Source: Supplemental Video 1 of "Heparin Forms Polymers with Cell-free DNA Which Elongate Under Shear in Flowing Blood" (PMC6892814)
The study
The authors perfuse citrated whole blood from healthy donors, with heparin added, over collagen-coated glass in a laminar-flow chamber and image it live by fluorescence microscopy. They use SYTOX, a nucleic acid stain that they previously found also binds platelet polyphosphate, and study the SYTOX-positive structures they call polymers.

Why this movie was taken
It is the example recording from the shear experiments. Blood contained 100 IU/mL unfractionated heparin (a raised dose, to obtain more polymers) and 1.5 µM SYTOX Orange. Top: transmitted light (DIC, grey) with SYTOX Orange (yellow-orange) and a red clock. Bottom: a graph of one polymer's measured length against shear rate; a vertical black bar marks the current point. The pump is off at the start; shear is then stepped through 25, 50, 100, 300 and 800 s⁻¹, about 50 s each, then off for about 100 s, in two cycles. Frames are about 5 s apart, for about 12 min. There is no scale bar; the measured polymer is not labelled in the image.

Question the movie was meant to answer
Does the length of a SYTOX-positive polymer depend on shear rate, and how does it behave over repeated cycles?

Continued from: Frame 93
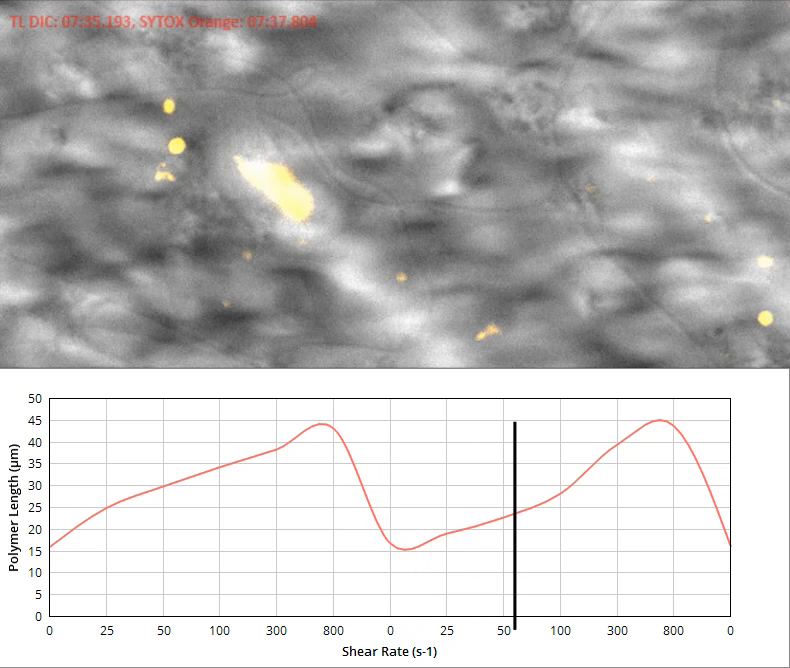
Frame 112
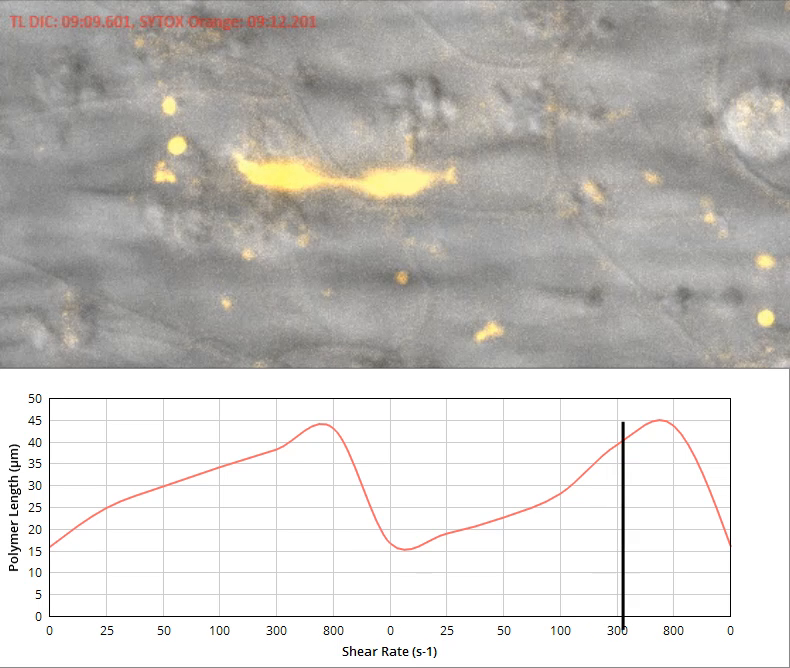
The tethered SYTOX-positive body extends again under rising drag and, at about 2.2 times its 07:35 length, approaches its first-cycle length of around 03:36, so its earlier lag has largely closed. It swung back toward the flow axis by 07:40, already showing a waist and two lobes, then lengthened step by step while its anchored end held and red-cell discs smeared into streaks. The largest gain, about a quarter of its length, came in the last 10 s, when the schedule raises shear to 300 s⁻¹.

The waist has now thinned into a narrow bridge, and the free lobe has drawn out a short terminal strand. Repetition of this pattern suggests a lasting weak, extensible region between denser masses, so the slack was delayed rather than lost.

At 08:54 the free lobe was deflected sideways and blurred while wall-bound spots stayed sharp, so it probably lifted or was moving. A large round cell, probably a leukocyte, lay at the anchored end then, and one lay along the body 5 s later, so contact with a passing cell, or the disturbed flow around it, is a likely cause. Realignment by 08:59 shows the bridge survived.

A cluster of granular bumps, probably platelets, now sits beside the free lobe and is larger than anything there in the clear views at 04:36–04:51, so more cells have been captured since. By red-cell scale the body with its thread is roughly 35 µm, against the graph's 40.

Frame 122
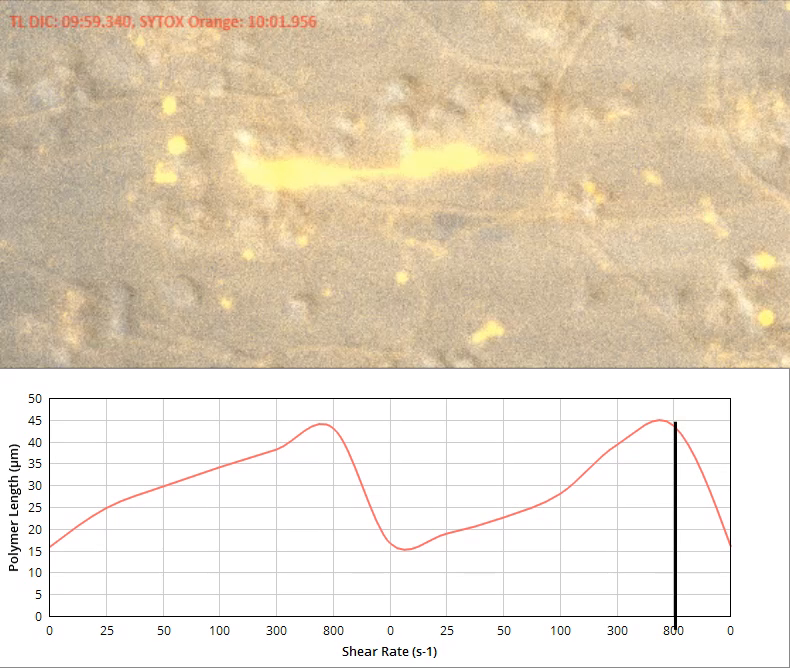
Strong flow draws the tethered SYTOX-positive body back to its first-cycle maximum, so one stretch and recoil has not changed how far it can reach, although it was shorter than before at low shear. Its anchored end holds while the free end advances, fastest in the first 10 s, lengthening the body by about a third in 50 s. By red-cell scale body plus thread reaches roughly 44 µm, as in the first cycle. The free lobe moves downstream as well as paying out a longer strand, so this is real extension. The graph has begun to fall, but the body shows no recoil.

The free lobe also shifts sideways onto a small stained spot that was already there and stays put, so its apparent side branch is overlap or contact, not growth. At 09:29 a very bright stained body swept past near a large round cell, smeared into a streak across the whole field, and was gone 5 s later: stained material is still arriving in the blood and not all of it is caught. More granular bumps, probably platelets, have settled along the wall near the free lobe.

The stained haze returns from about 09:34 and rises steeply at the end, again where the schedule goes from 300 to 800 s⁻¹. This recurrence suggests a link to flow, perhaps fewer red cells near the wall, though display rescaling remains possible; bridge thickness is therefore unreliable. A large round cell, probably a leukocyte, was gone by 09:24, so it was not firmly adherent.

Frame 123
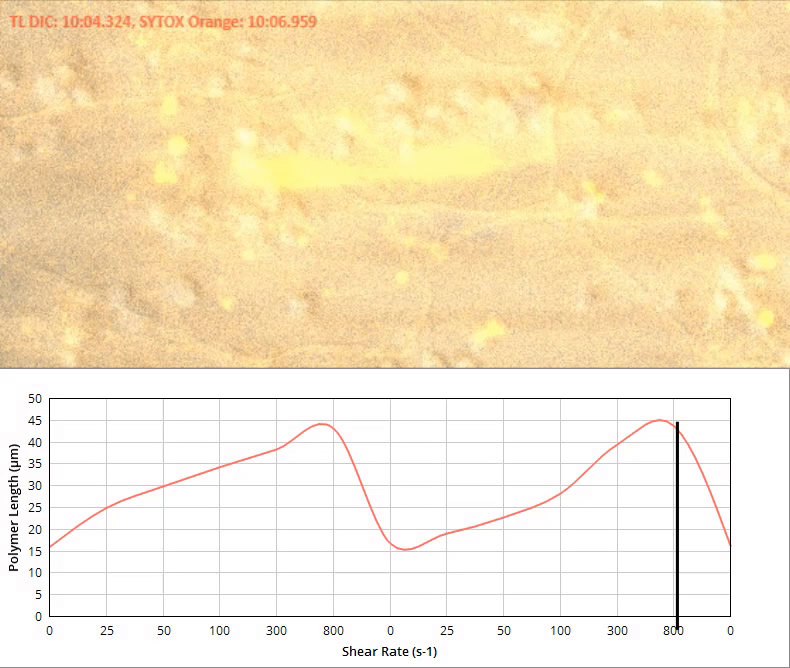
The tethered SYTOX-positive body remains stretched under flow, with no sign yet of second-cycle recoil. Its anchored end and the rounded bodies beyond it hold their positions, and the bulky free lobe is no nearer to them, perhaps slightly farther downstream. The faint terminal strand is lost in the haze, so total length is uncertain. Faint streaks along the body's axis suggest that blood is still moving, so the graph's dip again precedes any shortening.

The stained haze has brightened abruptly, hiding the bridge and making the body look like one thick band. This is no evidence of added polymer: the background rose over most of the field, and the first-cycle haze cleared within seconds to show the bridge intact. A display or background effect, or light from stained material above focus, remains possible.

The granular bumps beside the body stay where they were before the haze rose, so they are wall-bound, probably platelets or small platelet aggregates. The change over these 5 s is in contrast, not in capture.

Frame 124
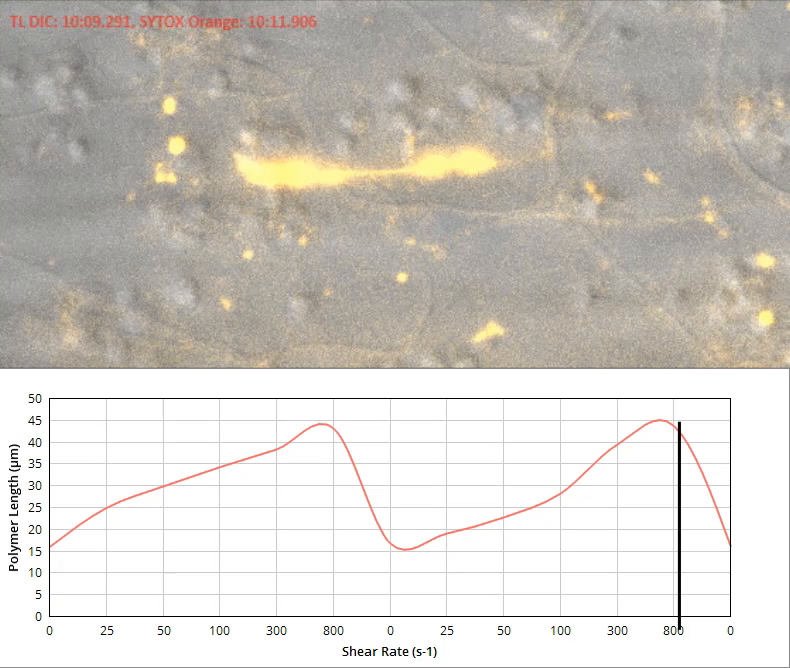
The SYTOX-positive body is still held stretched, and the cleared haze shows it was one connected structure throughout. Its anchored end and the rounded bodies beyond it have not moved, a thin bridge still joins the two lobes, and the free lobe shows no clear retreat. Its apparent shortening is mostly the loss of glare, and a faint strand can again be followed beyond the lobe. No sharp red-cell discs or rouleaux have returned as they did in the first recoil, so drag probably persists; the graph's fall to about 42 µm again does not mark recoil.

The haze vanished within 5 s without altering the body. In both cycles it peaked within about 10 s after the scheduled rise to 800 s⁻¹ and cleared while flow continued, so it does not simply follow shear. A change in background or display made at that step would fit, and a brief passage of stained material cannot be excluded.

The granular bumps beside the body keep their positions while blood passes, as wall-bound platelets or small platelet aggregates would. They are more numerous than in the clear views at 04:36–04:51, so many were captured since then. Most lack obvious SYTOX signal, so adhesion alone evidently does not make them stain.

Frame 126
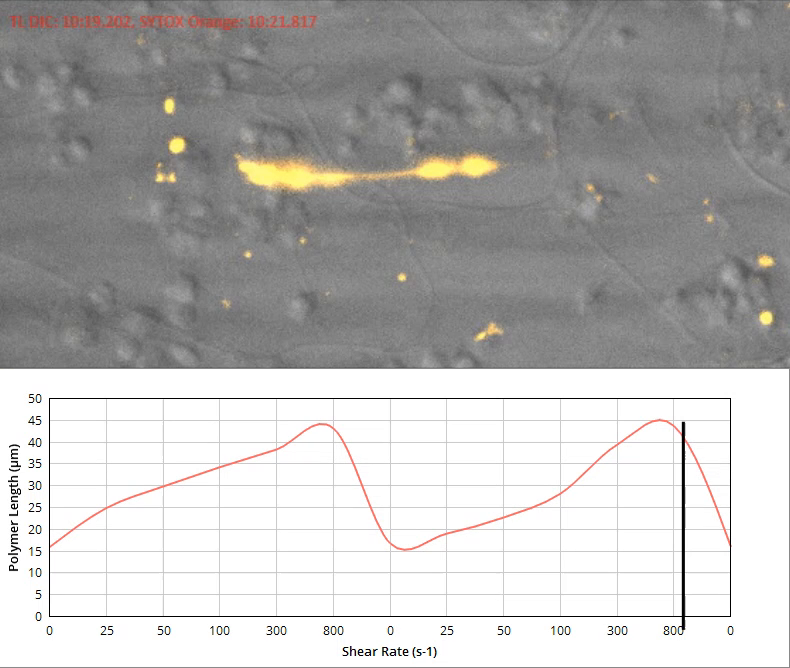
The SYTOX-positive body is holding its stretched length under continuing flow, which fits elastic tension now nearly balancing drag. Over 10 s its anchored end and the tip of its bright free lobe have not measurably moved, and the narrow bridge is intact. Background streaks still run along its axis and no red-cell discs have returned, so recoil has not begun despite the graph's dip to about 41 µm.

The free lobe again resolves into two beads, as in the first cycle, which supports a reproducible internal arrangement of dense and extensible regions. The terminal strand has nearly disappeared, but the halo and many small wall-bound spots dimmed with it, so it has probably fallen below visibility; retraction or loss of the strand is not established.

Most granular bumps beside the body hold their places against the flow, as adherent platelets or small aggregates would. Clusters upstream and downstream of the body are also fuller than in the equally clear first-cycle views around 04:36, so platelets have probably kept accumulating on the collagen despite heparin and citrate. Collagen and von Willebrand factor can hold platelets without thrombin, so this is not surprising.

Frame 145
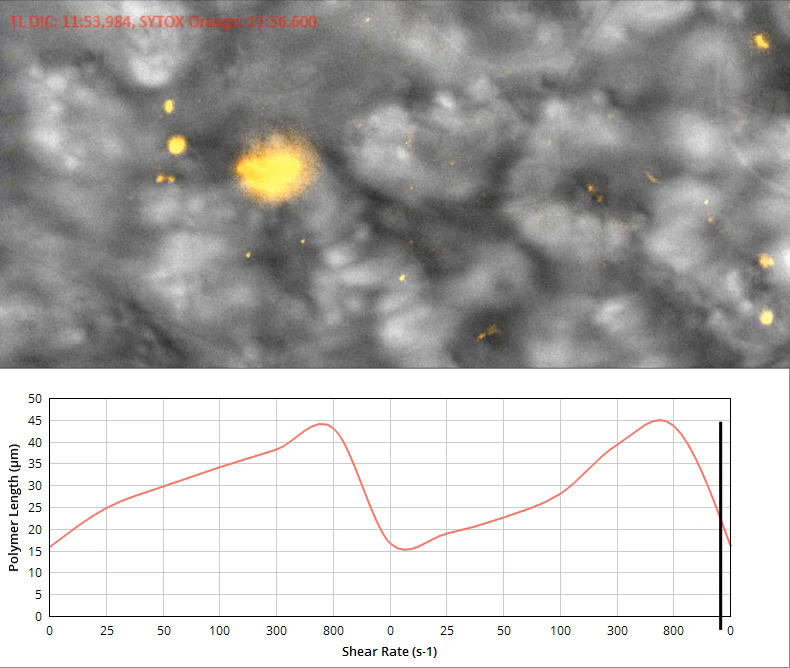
The SYTOX-positive body is recoiling a second time as flow dies away, so its stretch is again largely reversible. It stayed extended until about 10:39, had drawn back slightly by 10:49, and has shortened to about a third of its stretched length. The retreat was uneven: it paused near 11:14–11:24, fell sharply by 11:29, then opened out again a little by 11:39 before closing. The two lobes approached along an intact, shortening bridge and merged only after 11:39, while the anchored end held. This gathering-in favours elastic refolding over breakage or loss of the free lobe.

The recoil took over a minute, longer than in the first cycle. Red-cell streaks softened into blurred clumps only gradually, so lingering, fluctuating drag probably slowed it and drew it out again for a moment, though a more sluggish network could too.

The final mass is rounder, and its soft halo beside sharp wall-bound spots suggests that it bulges toward the lumen, so projected length may slightly exaggerate the shortening. It is near its starting size, already below the graph's 22 µm.

Across both cycles, length rises with shear and returns without flow, although delayed stretching in the second cycle shows that history also matters. Its chemical identity remains unresolved.

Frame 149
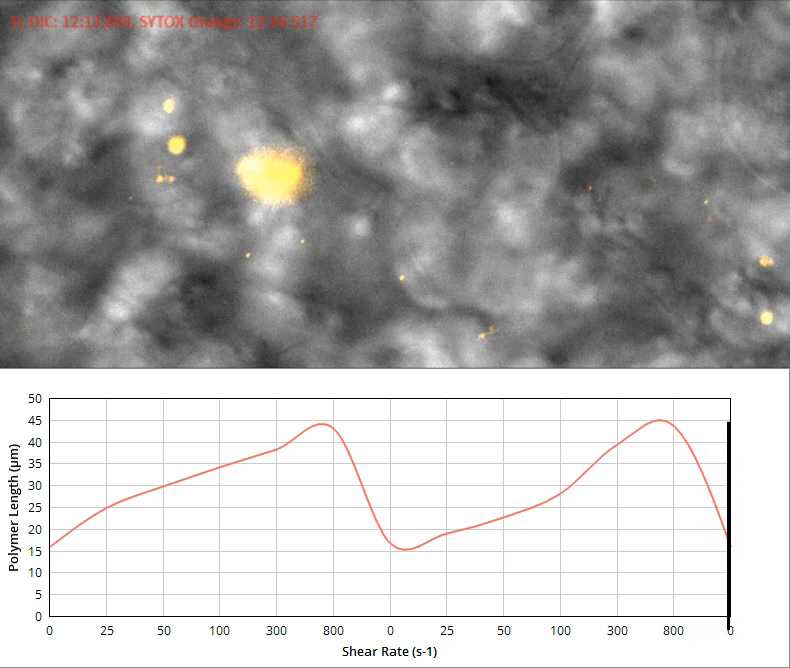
The SYTOX-positive body has settled into its recoiled state, so the second retraction is essentially complete. Its anchored end has not moved, and its projected length only flickers by about a tenth, finishing slightly shorter and roughly a third of its stretched length. Its halo also waxes and wanes, which fits a soft, lumen-facing mass swaying or overlying cells scattering its light. By red-cell scale the body is about 9 µm, or about 17 µm with its thread, close to the graph's return toward 16 µm.

Blood cells are still rearranged every 5 s, so residual drift persists but no longer extends the network. A bright stained cluster and a streaked body appeared and vanished within 5 s, so they were passing material. The rounded bodies and several small spots hold, while others dim, probably with focus.

The body has thus survived two stretches without visible rupture or lasting elongation, as expected of a tethered elastic network. Mechanics alone cannot tell polyphosphate from DNA, and one polymer cannot show how general this is.

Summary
The SYTOX-positive body behaves like a soft, elastic network held at one end near the collagen surface while blood drags on its free end. Near rest (0:00) it was compact, with a thread leading toward small stained bodies. It held that shape while rouleaux persisted, began to lengthen around 00:50, and opened into two lobes joined by a narrow bridge. It then grew partly in bursts about 50 s apart (near 02:30, 03:15 and 04:10) as red cells blurred into ever fainter streaks, reaching about 44 µm, thread included, by 04:41.

As the blood slowed, it began to shorten at 04:56, the lobes drew together (05:16) and merged (05:31), and the body was compact at 06:00. The second stretch began around 06:45 and initially lagged (07:35). It had nearly caught up by 09:09 and reached about 44 µm again at 09:59. Recoil was slower and less even this time, starting around 10:44 and complete by 12:13. The anchored end held throughout. Drag probably unfolds slack material and stored tension gathers it back; whether that material is polyphosphate, DNA or both remains unknown.

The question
For this one polymer, length rises with shear rate and falls back when flow stops, twice, without rupture or lasting elongation. The graph fits the images well if each label marks the start of its 50 s step and the measured length includes the thread; red-cell blur deepens on the same timetable. This explains why the curve falls while the body is still stretched (04:11, 09:59): between labels it only joins measured points.

Averaged over each step and with the thread included, length was about 21, 28, 34 and 40 µm at 25, 50, 100 and 300 s⁻¹ in the first cycle, and about 19, 22, 29 and 38 µm in the second. Both cycles then peaked at about 44 µm at 800 s⁻¹. The response is therefore steep at low shear and shallow at high shear. Rate alone does not set length, because the second cycle is shorter at low and intermediate shear. Bursts near the expected steps argue for shear as a driver, but shear rose in order both times, so creep still contributes an unknown part.

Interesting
1. The second stretch lags at low shear, then reaches the same maximum. The network may refold more tightly after its first extension. I am fairly sure of the lag, less of its cause, since platelets also gathered near the body in the meantime. Test: repeat cycles with measured flow, varied rest times and randomized shear order.

2. A narrow bridge between two dense lobes forms in both cycles. This could be a lasting, loosely crosslinked region between compact domains. I am fairly sure of the pattern, unsure of its composition. Test: map local strain, label DNA, histones, polyphosphate, von Willebrand factor and fibrin, and apply DNase or polyphosphatase during flow.

3. Granular bumps, probably platelets, are clearly more numerous on the wall at 10:19 than in equally clear views near 04:36, yet most do not stain. Platelet capture continues under heparin and citrate, and adhesion alone does not make a platelet SYTOX-positive. Confidence in the accumulation is high, in the cell identity moderate. Test: label platelets and leukocytes, and ask which adherent cells become stained or sprout polymers.

4. The final mass (12:13) looks broader than the starting one, although its length is similar. It may have swollen, captured material or refolded more loosely. Confidence is low, because focus, tilt toward the lumen and display scaling could do this. Test: take z-stacks at fixed exposure at each rest and compare volume and total SYTOX signal.

